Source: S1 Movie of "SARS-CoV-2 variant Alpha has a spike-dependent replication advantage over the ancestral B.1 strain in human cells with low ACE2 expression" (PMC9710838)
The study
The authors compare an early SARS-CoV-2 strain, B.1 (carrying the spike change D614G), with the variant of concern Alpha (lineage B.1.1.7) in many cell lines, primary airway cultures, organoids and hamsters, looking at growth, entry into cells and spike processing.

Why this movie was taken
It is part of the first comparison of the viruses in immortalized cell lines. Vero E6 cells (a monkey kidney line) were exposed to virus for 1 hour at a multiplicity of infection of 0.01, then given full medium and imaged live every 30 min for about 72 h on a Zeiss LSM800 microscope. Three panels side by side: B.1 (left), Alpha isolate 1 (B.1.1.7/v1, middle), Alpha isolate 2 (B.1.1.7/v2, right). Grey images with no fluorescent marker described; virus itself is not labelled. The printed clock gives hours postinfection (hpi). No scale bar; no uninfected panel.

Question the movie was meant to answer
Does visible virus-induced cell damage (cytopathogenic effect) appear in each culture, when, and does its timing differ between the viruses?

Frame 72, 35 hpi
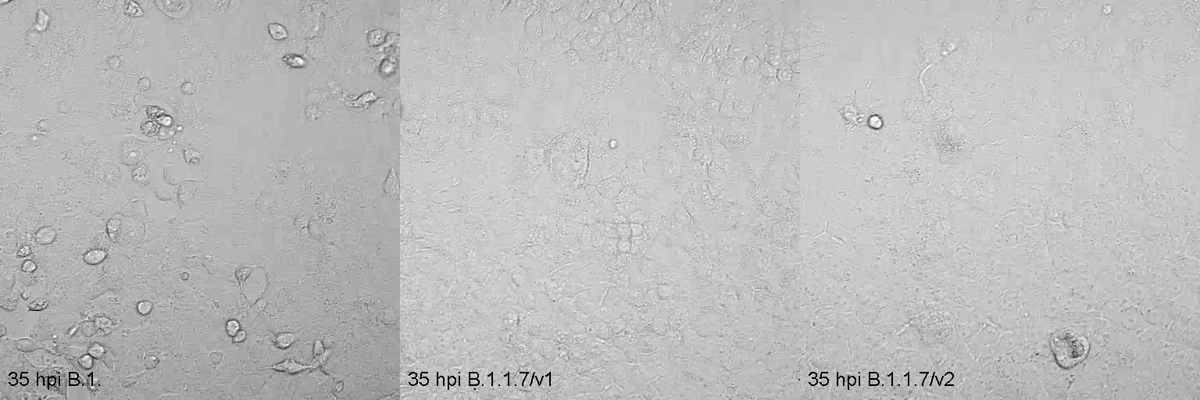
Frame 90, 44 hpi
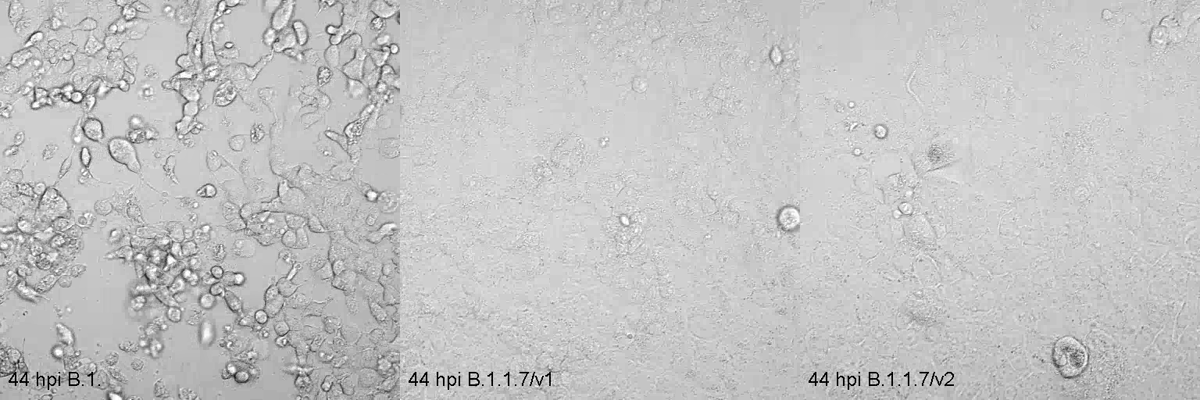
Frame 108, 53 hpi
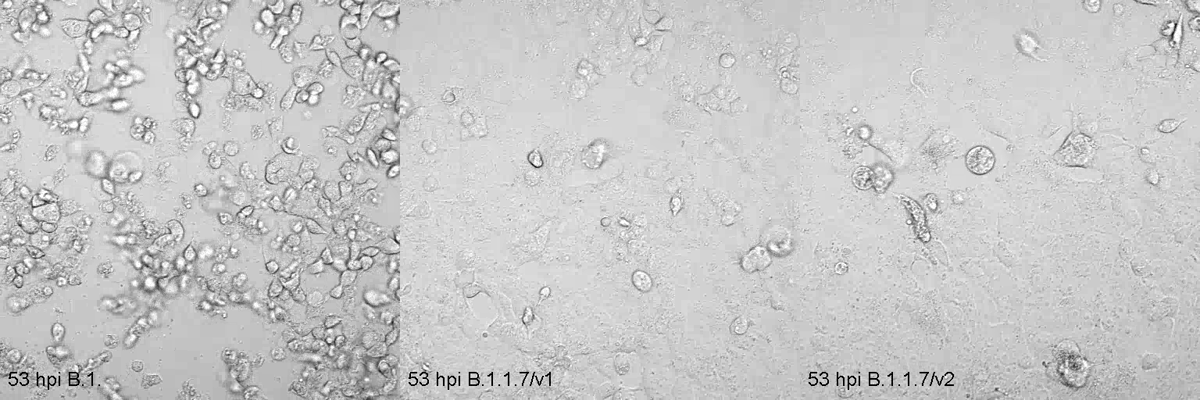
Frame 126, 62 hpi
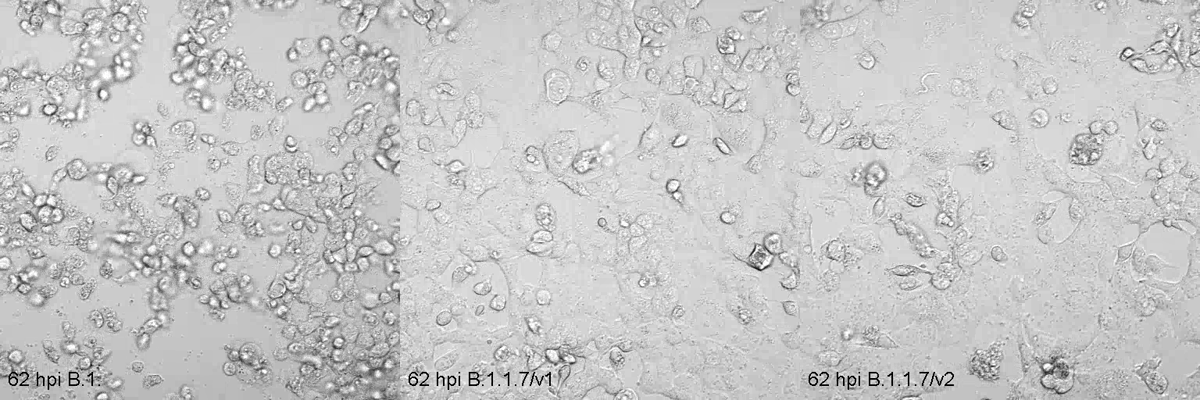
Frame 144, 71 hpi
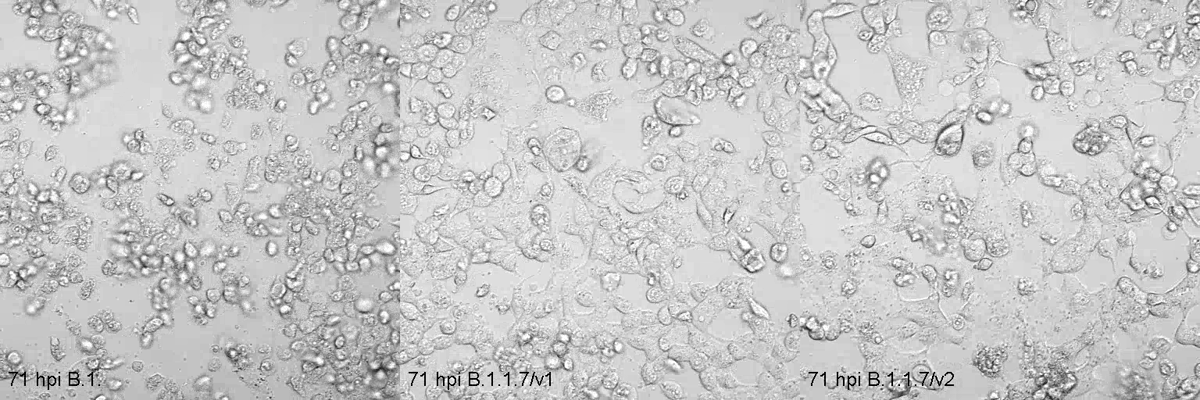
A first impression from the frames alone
Alpha damage is both later and slower to fill the field, so the delay is probably more than a fixed lag. Seen: B.1 goes from scattered rounding at about 30-35 hpi to clumps and bare dish by 44. Both Alpha sheets show local damage in the 40s, break open around 56-62 and still keep connected flat cells at 71-72 (most clearly v1). The notes measured a 10-50% rise in about 7 h for B.1 and 15 h for either Alpha isolate, while tenfold less B.1 shifted onset by about 6 h and barely slowed the rise. Known: a lower input mainly shifts a growth curve, whereas a longer replication cycle, lower burst or slower killing also changes its spread in time. Inference: Alpha differs in a step repeated in each round or in variable time to death, rather than only in starting dose. One field per virus and no uninfected control limit this.

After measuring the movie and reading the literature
Alpha kills the cell layer later and slower
In the two filmed sets of monkey-kidney cells, both Alpha isolates began to damage the cell layer later than the earlier B.1 strain and then spread the damage roughly half as fast, which fits slower virus growth better than a simple late start, although the cause was not tested.

What cannot be tested comes first: there is no uninfected culture, one field per virus and dose, and no label for infected cells. The timing below is seen; the cause is inferred.

Vero E6 monolayers given B.1 stay flat for about 30 hours, then round, retract and clump; half the field is altered by 40.5 h. Both S1 Alpha cultures pass 10% only at 52.5 h and then need 14-14.5 h, against 6.5 h, to reach 50%. Connected flat cells remain at 72 h. A self-scaled threshold and a second image measure agree. The first reader's numbers are right. In S2, v2 takes 15 h against 7.5 h for B.1; v1 is slower from 10 to 30% but is cut off before 50%.

A fixed lag does not describe the S1 curves. Neither does a lag with a lower ceiling. A 16 h later onset with a 2.2-2.4-fold stretch fits both Alpha fields closely, while tenfold less B.1 is mainly a shift. For S2 v1, stretch and ceiling cannot be told apart. Within S1 fields, 7 of 8 completed v1 subfields were slower than any B.1 subfield, but only 5 of 7 for v2, whose spread owes much to patches starting up to 18 h apart. Early doubling times in S2 did not separate v1 from B.1.

Slower growth per infection round is the most consistent reading, at about 60%. A lower dose postpones the same rise, while poorer infectivity or a longer cycle flattens it in a simple uncalibrated model. The source's onset plot hints the same way: a tenfold dose cut costs about 5 h for B.1 but 12-15 h for Alpha, by eye and with wide scatter. Stocks were back-titrated. Against it, titres rise almost in parallel from 16 to 24 h, so staggered infection or slower killing may contribute. Weak Alpha spike cleavage in Vero E6 is a candidate, untested here; the source's entry assays used other cells.

In print, the source reports late onset and slower virus ramp-up but scored only onset. The nearest other paper reports late Alpha damage in Vero cells and proposes a slow growth cycle. Two studies found little Alpha delay under other conditions. Killing onset and steepness have been separated for other variants. What is left as new is the measured stretch in these few fields and the dose contrast: a modest extension of a known Vero phenotype.

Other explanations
1. Lower effective Alpha dose alone: about 13%. For: an offset of just over 1 log exists at 16 h in Fig 1C with parallel rise to 24 h; B.1's own stretch per tenfold (1.3, range 0.9-1.7) could compound. Against: at 4.5-6.5 h per tenfold, a 16 h delay needs roughly a 300- to several-thousand-fold error; inocula were back-titrated and stocks' PFU and genomes did not differ significantly (5 Alpha, 12 B.1); modelled dose does not stretch.

2. Slower or more variable killing, or staggered infection across the field: about 17% as main cause, likely contributor. For: v2 onset differs by 18 h between subfields; v1 damage trails titre longer (from about 5.2 log to mean onset: B.1 about 16 h, v1 24 h, v2 14 h; rough interpolation across experiments); broad killing stretched the model (18.3 h). Against: v2 shows no longer titre-to-damage gap, and Alpha titre itself is late.

3. B.1 stock enriched for Vero-adapted furin-site variants: about 6% as sole cause; it would explain, not remove, the rate difference. For: arises fast in Vero E6 and gives large plaques. Against: B.1 spike is cleaved, more than Alpha's, in infected Vero E6.

4. Culture ageing, focus or contrast, or a lower final ceiling: about 4%. Against: two measures and self-scaled thresholds agree; ceiling fits S1 worse (0.044-0.053 against 0.008-0.015). Not excluded for S2 v1, and no uninfected or late-starting B.1 control exists.

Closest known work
Nearest: PMC8709059 (opened, passages): delayed CPE for B.1.1.7 against B.1 in Vero CCL81, virus released at 12 h, read as a slow growth cycle. Same idea. Left as new here: the measured spread curve after onset and the comparison with a tenfold B.1 dose change.

- PMC9710838 (source, opened): same films; later onset and slower virus ramp-up, spread rate not measured.
- PMC8781966 (opened, passages): Alpha smallest plaques of four variants in Vero E6, fewer progeny; no B.1, no time-lapse.
- PMC10537736 (opened, passages): impedance and time-lapse in Vero-TMPRSS2 separate time to, and steepness of, maximum killing; same type of measurement, no Alpha.
- PMC9038516 (opened, passages): Vero E6, MOI 0.0001; Alpha and non-VOC CPE both first seen at 56 h. Goes against a general Alpha delay, with coarse sampling.
- PMC8406299 (opened, passages): Alpha and BavPat B.1 highly similar by RNA in VeroE6/TMPRSS2. Also against a general defect; different cells and readout.
- PMC11477365 (opened, passages): Alpha small plaques and lower replication than other variants in Vero E6.
- PMC7654748 (opened, passages): furin-site adaptation in Vero E6 gives large plaques; the stock rival.

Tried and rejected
- Early exponential doubling: S2 B.1 4.7 h against v1 4.9 h and v2 6.8 h, which goes against a clear rate gap; S2 B.1 is unstable because sparse early rounding entered the fit. Reported, not relied on.
- Subfields: 2 of 7 v2 subfields in S1 and 1 of 2 in S2 lie within the B.1 range; claim of uniformly slow local spread dropped.
- Shift plus lower ceiling: worse in S1, nearly equal for S2 v1.
- Single-pixel times: pick up monolayer texture and are cut by the film's end.
- Plaque-front test by neighbour correlation (0.36 B.1, 0.06 v1, 0.36 v2): no conclusion.
- Self-scaled threshold on S2 v1: false early crossings.
- S1-S2 dose shift in single Alpha fields: v1 9 h, v2 2.5 h; too variable, and v2 disagrees with Fig 1B.
- Model: illustrative, unfitted; a tenfold lower burst gave no usable curve.

